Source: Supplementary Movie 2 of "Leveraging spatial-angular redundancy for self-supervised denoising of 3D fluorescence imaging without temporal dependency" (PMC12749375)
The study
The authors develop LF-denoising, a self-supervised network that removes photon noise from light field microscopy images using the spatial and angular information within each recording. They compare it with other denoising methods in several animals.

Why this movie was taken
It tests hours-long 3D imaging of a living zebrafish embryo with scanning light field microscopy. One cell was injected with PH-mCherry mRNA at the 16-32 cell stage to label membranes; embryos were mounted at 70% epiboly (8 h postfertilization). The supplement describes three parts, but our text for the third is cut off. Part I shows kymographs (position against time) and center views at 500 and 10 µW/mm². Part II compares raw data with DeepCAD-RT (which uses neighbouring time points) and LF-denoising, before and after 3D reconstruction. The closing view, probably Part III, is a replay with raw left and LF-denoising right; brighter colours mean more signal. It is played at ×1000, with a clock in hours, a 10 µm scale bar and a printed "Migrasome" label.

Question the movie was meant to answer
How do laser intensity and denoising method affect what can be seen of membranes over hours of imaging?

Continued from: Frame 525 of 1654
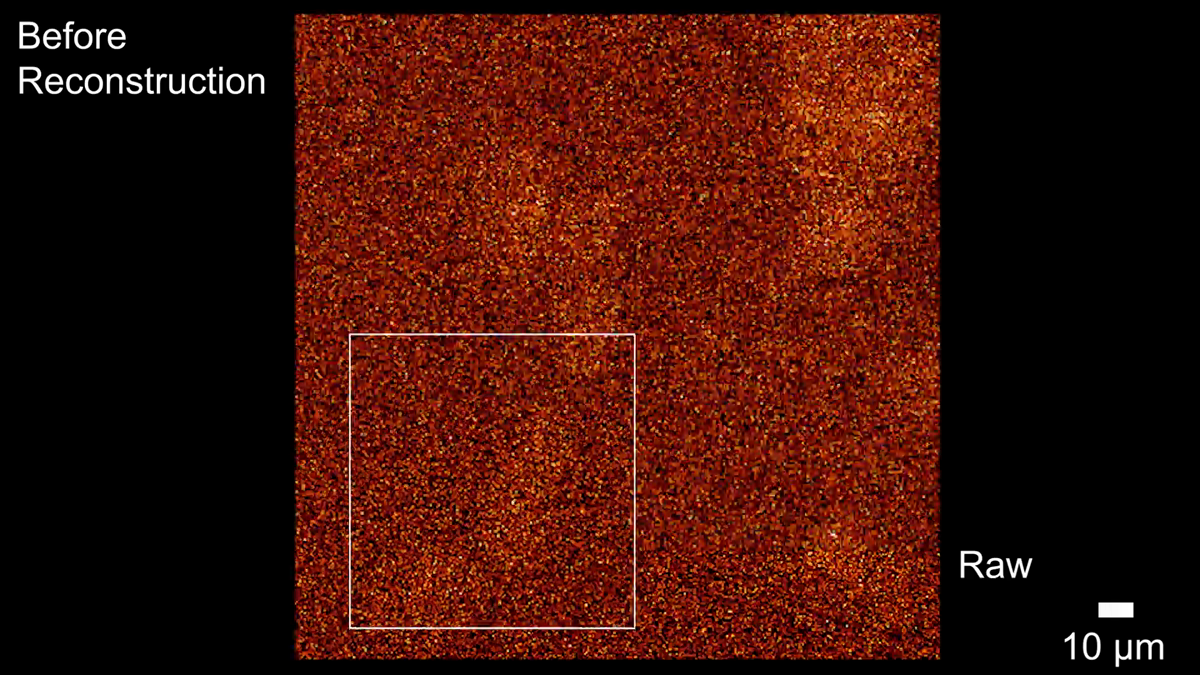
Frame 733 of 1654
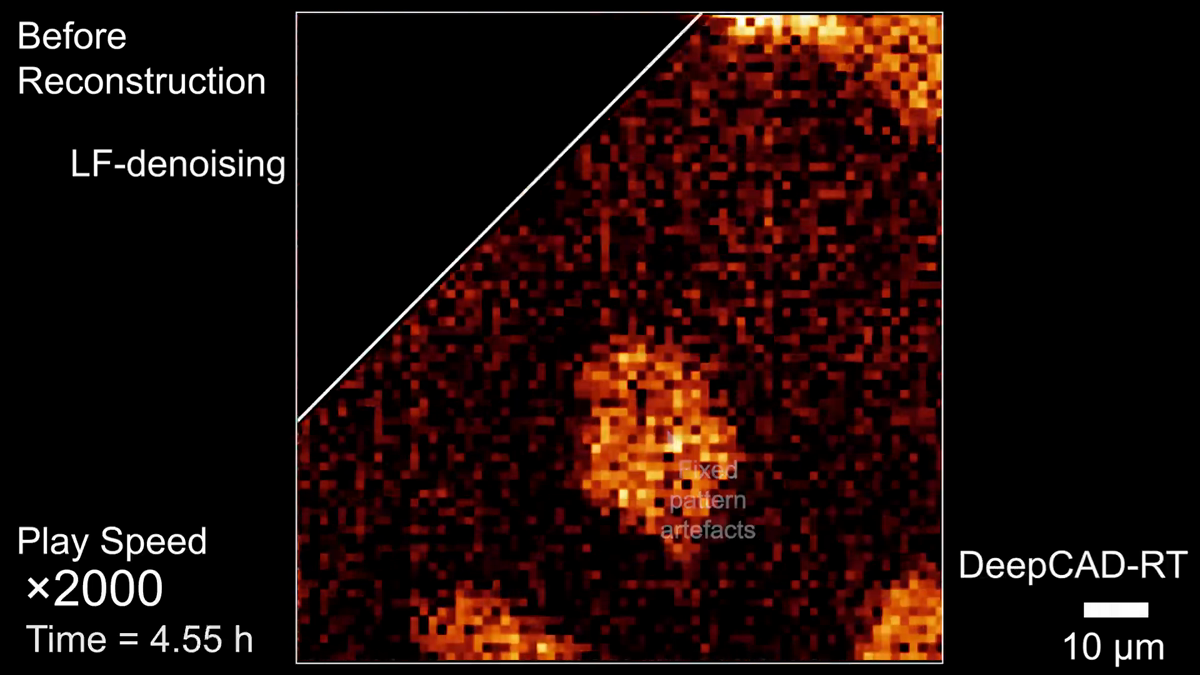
The labelled cells in the boxed area are rearranging, and the enlarged group changes shape over about three hours. Denoising with DeepCAD-RT shows two joined lobes of PH-mCherry at 2.08 h, once enough of the group is uncovered. By about 2.5-2.7 h these become two bodies with a dim gap between them, together about 45 µm long. They join again by 2.98 h, bend into a chain by 3.65 h, and gather into an oval of roughly 23 by 30 µm at 4.55 h. Two lobes that part and rejoin fit at least two deep cells sliding past one another, better than one cell stretching and rounding, although cells overlapping in depth cannot be excluded.

Meanwhile the upper patch moves outward and the lower ones shift the opposite way, by roughly 10 µm between 1.93 and 2.83 h. Diverging paths argue against embryo drift alone here and fit local cell movement or tissue spreading.

The checkered gaps inside cells are labelled fixed-pattern artefacts, so they are not membrane holes or vacuoles, and brightness swings may be equally unreliable. LF-denoising has so far uncovered only unlabelled surroundings.

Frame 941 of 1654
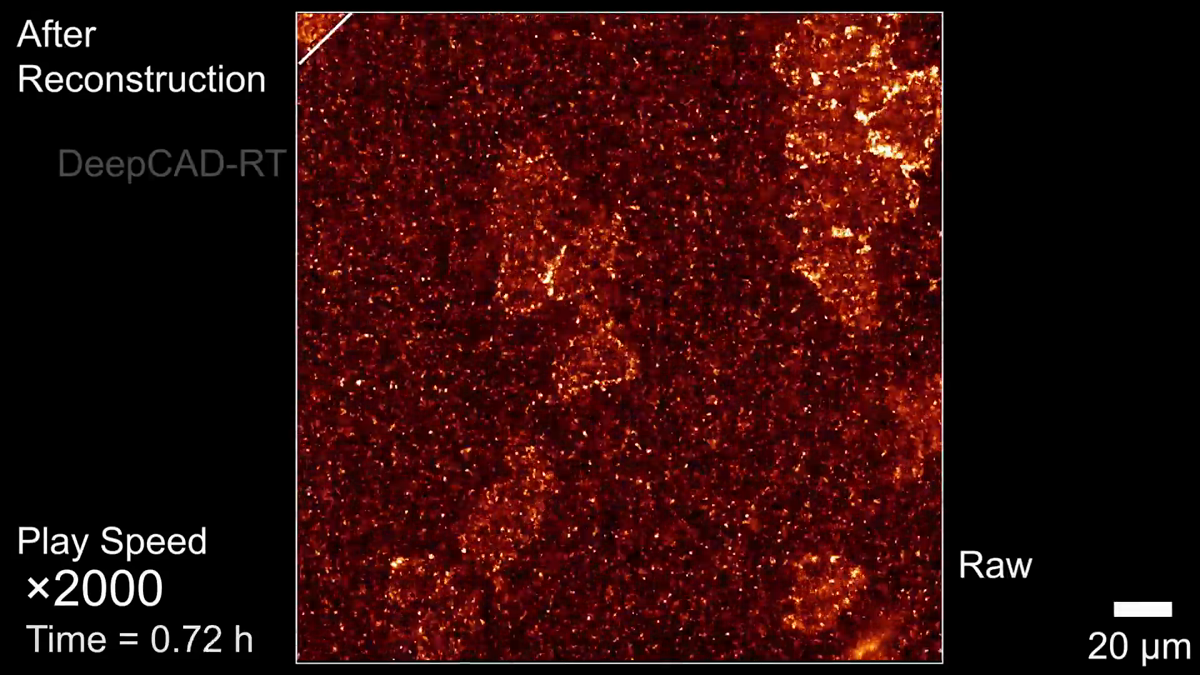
The enlarged group now looks like at least two labelled cells pressed together and remodelling their contact. With LF-denoising, strong PH-mCherry signal forms a lengthwise seam at 5.45 h, as expected where two membranes meet, which weakens the single-cell reading. By 6.28 h the bright seam runs crosswise and the group has tapered arms and a tail; by 7.17 h it is a broader, dimmer block whose centre has shifted about 8 µm. Cells rotating or sliding past one another would explain this, but a division or a change in the depth viewed could too. The neighbouring cells move toward the field edge over the same period.

Bright dots then gather at the group's lower margin from 7.17 h, and by 7.55 h one or two compact dots lie free, several micrometres outside it; one persists to 7.92 h while the cells' contact seam brightens again. The pair has probably shed a membrane vesicle, although debris drifting past could look the same. No fibre joins dot and cell, so calling it a migrasome is not justified.

The reconstructed raw view restarts at 0.20 h. By 0.72 h it shows membrane rims and bright contacts in the labelled groups, but the scattered specks resemble noise more than vesicles.

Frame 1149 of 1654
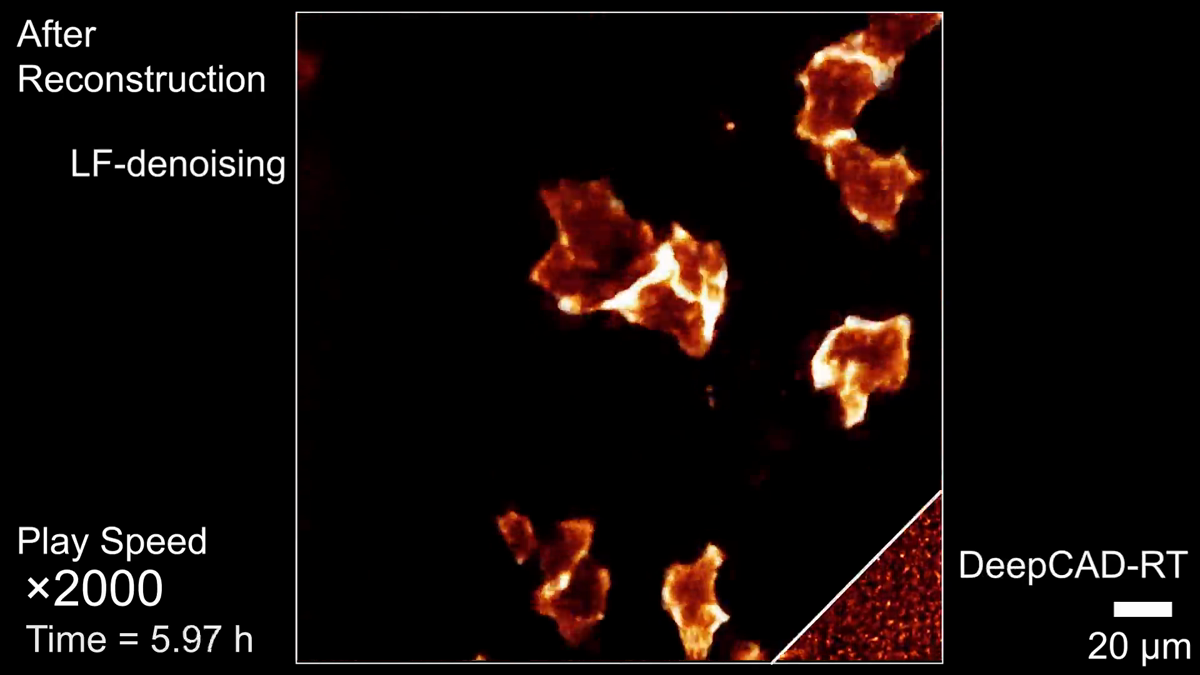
The labelled cells are loosening from crowded neighbours into smaller groups joined by narrower contacts, as migrating tissue can do while staying partly adhesive. Reconstruction shows the strip along one side at 0.72 h opening into rounded cells by 2.45 h, with a tapered chain there at 5.97 h. Another cell travels inward from the field edge and toward this chain, covering roughly 40 µm between 3.35 and 5.97 h, while the central group moves much less, so uniform embryo drift cannot explain it. By 5.97 h its broad end faces roughly its direction of travel and a stout process trails, probably a rear awaiting contraction, though too thick for a retraction fibre.

This wider field shows that the pair enlarged earlier is the smaller group near the lower edge. The central group is a separate and larger one, and its branching PH-mCherry seams suggest several cells in contact, although the squarish pattern at 5.08 h may be partly artefact.

An isolated dot about 3 µm wide stays within a few micrometres of one place from 4.93 to 5.97 h, so it is probably a real vesicle or cell fragment and not noise; its source was not seen.

The clock needs caution: the same cell arrangements appeared in Part I with readings about 1.6-1.9 h later.

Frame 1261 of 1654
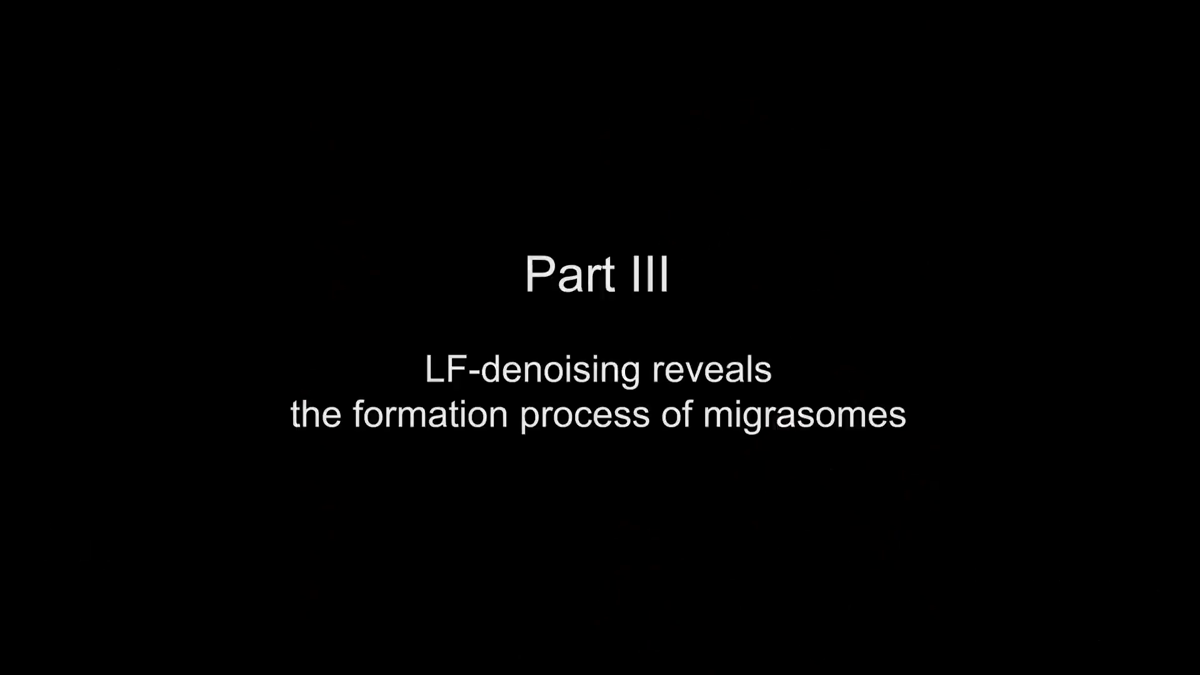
A cell at the edge of the central group pulls away and leaves a membrane vesicle behind, the best migrasome candidate so far. PH-mCherry gathers in a bright knob at one end of the cell by 6.42 h and is still there at 6.88 h. By 7.33 h a thin, roughly 25-30 µm tether joins knob and cell; by 7.85 h only a tapered stump remains, with a bright dot beyond a gap of about 15 µm that widens by 8.30 h. The tether fits a retraction fibre or drawn-out rear that has broken or thinned below detection. The dot looks about 4-5 µm wide, probably enlarged by blur, so a shed cell fragment remains possible.

Rears are being drawn out elsewhere too. A cell that entered from the lower edge moves inward and trails a process nearly 30 µm long by 7.47 h; this thins, is pulled in by about 7.8 h, and leaves only a small dim remnant, last clear near 8.15 h. The bright dot beside the lower pair also lies free from about 7.6 h and lasts beyond 8.4 h.

Vesicles, cells and groups all drift the same way by roughly 14-23 µm after 7.8 h, so bulk tissue or embryo drift contributes, and only the separation along the tether reports withdrawal.

Part III's title, announcing migrasome formation, supports this reading but does not prove it.

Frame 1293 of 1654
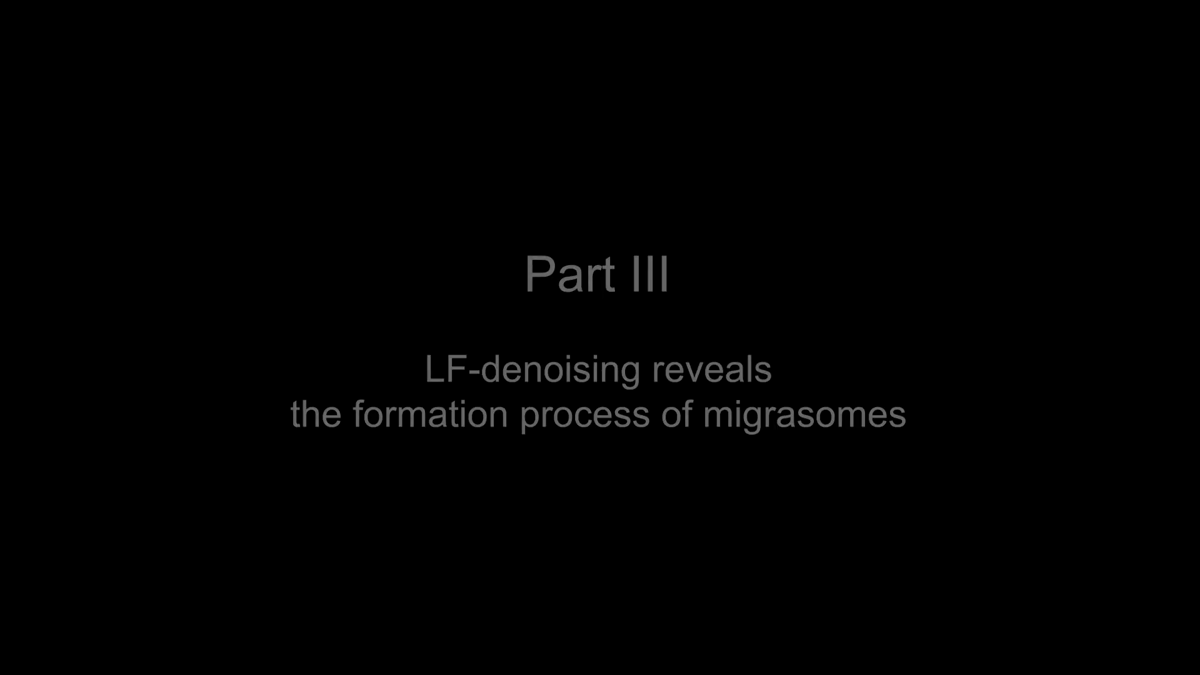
The embryo's cells stay out of view while the Part III heading brightens and fades, so this interval neither supports nor weakens the migrasome candidate.

The replay can test the order of assembly. In cultured cells, migrasome sites on retraction fibres are marked by sphingomyelin synthase 2. The kinase PIP5K1A then makes PI(4,5)P2 there, which recruits Rab35 and integrins to anchor the site, and tetraspanin- and cholesterol-rich membrane stiffens and swells into a vesicle. If this PH domain binds PI(4,5)P2, PH-mCherry could brighten at such a site through lipid enrichment as well as extra membrane.

A true migrasome should therefore grow on the tether as the cell withdraws. The earlier candidate was already a bright knob at the cell's end before any tether was visible, which leaves open a pinched-off piece of cell rear, or a fibre too short to resolve at first.

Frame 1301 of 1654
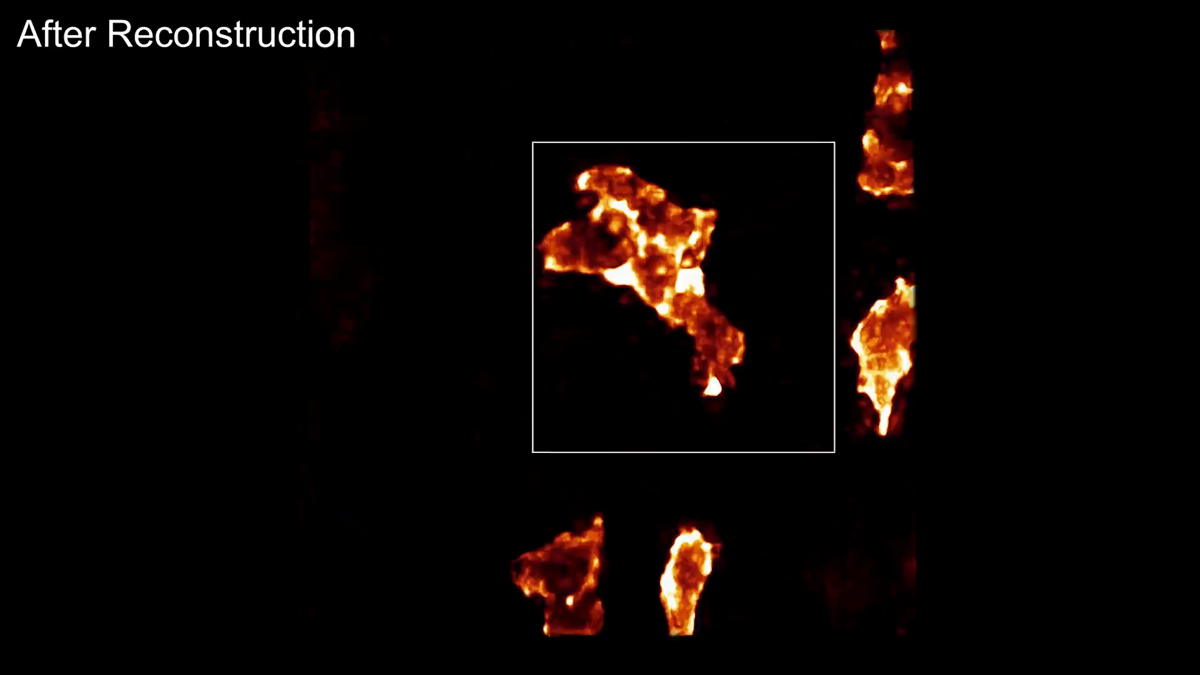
The replay returns to the labelled group with an outlying cell still attached, apparently just before it leaves its vesicle behind. This cell extends from the group and narrows at its free end to a bright PH-mCherry knob, roughly 4-5 µm across if the field is the same size as before. A short neck seems to join knob and cell, but no long tether is visible. The arrangement resembles the earlier view near 6.4-6.9 h, though no clock confirms the time.

The knob probably gathers folded membrane at the cell's rear, perhaps where adhesion holds it as the body begins to move; PI(4,5)P2 enrichment could add signal. Brightness alone does not identify a migrasome, because saturated wedges also lie where cells meet in the group, probably from stacked membranes, and a neighbouring tapered cell has a bright tip too.

The knob's presence before a visible tether keeps a pinched-off cell rear possible. Movement cannot be judged from this single view.

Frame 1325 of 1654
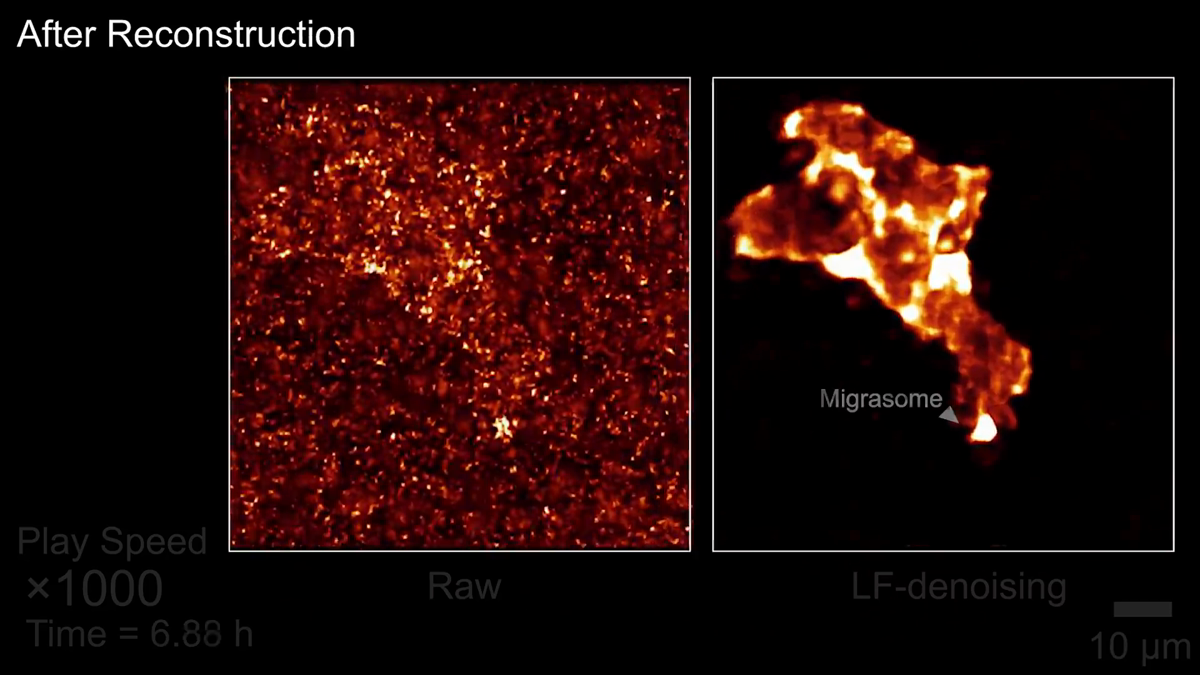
The labelled cells are held at one moment while the view enlarges, so they have not moved or changed. The clock now reads 6.88 h, confirming that the outlying cell is still joined to its bright knob, shortly before the tether was seen at 7.33 h.

The authors label this knob a migrasome. The raw recording has a compact bright cluster at the same place relative to the group, so the PH-mCherry concentration is real signal and not something denoising created. The knob outshines most of the cell's own surface, suggesting tightly packed or folded membrane, or a small vesicle whose near and far walls blur together; PI(4,5)P2 enrichment may add to it.

The scale bar confirms about 4-5 µm, large for a migrasome, which is usually 0.5-3 µm (PMC11473597), although blur adds to it. The short neck is lost in the raw noise, so whether the knob sits on a retraction fibre or directly on the cell's rear remains open.

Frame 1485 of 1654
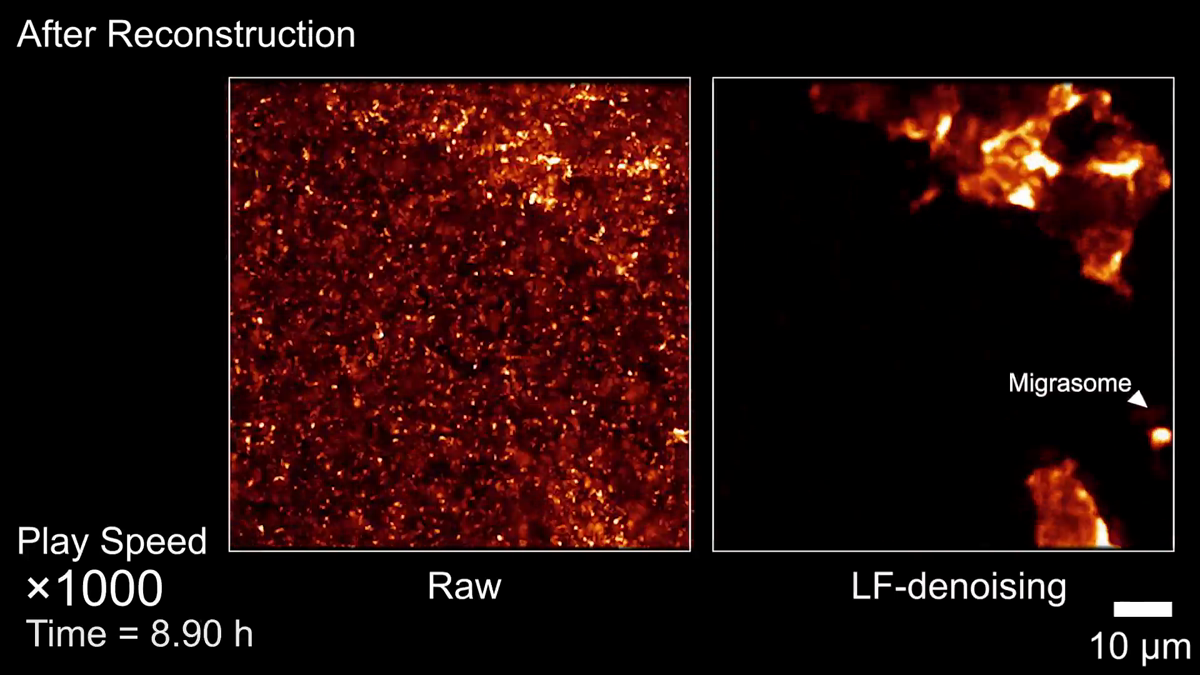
The outlying cell draws its rear back into the group and leaves the PH-mCherry-rich knob behind as a separate vesicle. From 7.21 h its body moves off, and by 7.36-7.44 h a beaded link about 20 µm long and only 2-3 µm wide joins it to the knob. That width is close to the blur, so a retraction fibre or a drawn-out rear would look alike. By 7.55 h the link is a thicker, tapered tail ending beside the knob, as if rear membrane flowed back into it. The tail then leaves quickly, opening a gap of roughly 15 µm by 7.77 h that holds until about 8.0 h, when a thin extension still points at the vesicle; the gap widens to 25-30 µm by 8.60 h. Rear contraction after the link fails or thins below detection would explain the fast step.

Vesicle and group drift sideways together, by about 30 µm for the vesicle, so it probably rides with surrounding tissue or a drifting embryo.

The knob was already present, then rounds and ends nearer 3 µm without swelling, so a shed cell fragment stays possible. The raw signal still marks it at 8.90 h. Another labelled cell enters nearby, with no visible contact or uptake.

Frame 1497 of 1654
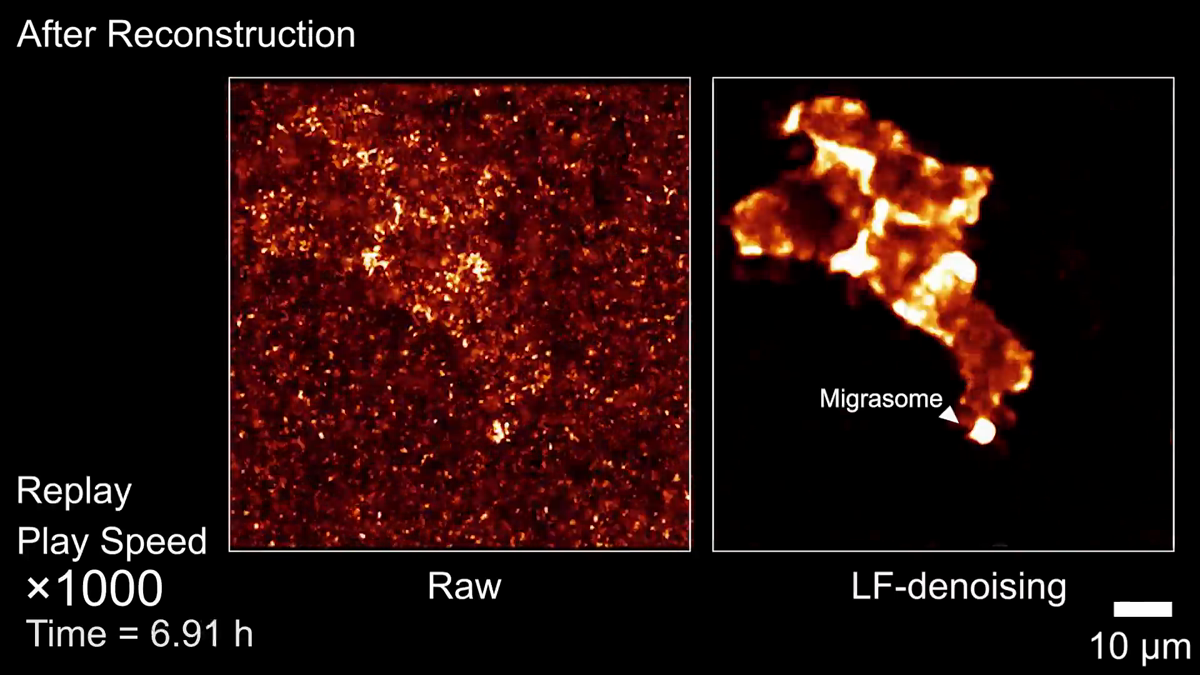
The replay returns the system to about 6.9 h, before separation, so the knob has not fused back with its cell; the vesicle was last seen still free at 8.90 h. At 6.91 h the outlying cell again stretches from the labelled group and narrows to the PH-mCherry-rich knob. The knob is about 4-5 µm across and meets the cell through a short, dim neck a few micrometres wide. That looks much broader than a typical retraction fibre, so the knob probably sits at the end of the cell's rear, which keeps a pinched-off fragment possible alongside the authors' migrasome label; blur could, however, widen a thin fibre.

Placing the two times side by side shows what changed: the knob was displaced about 30 µm almost purely sideways, while the cell's rear shared that drift and also withdrew. In the wider field other cells and an unrelated dot drifted the same way, so the sideways motion is probably bulk tissue or embryo drift. What the comparison supports is that the knob did not follow the rear as it withdrew; it does not show what holds the vesicle. Slight rounding of the knob since 6.88 h is too small to interpret.

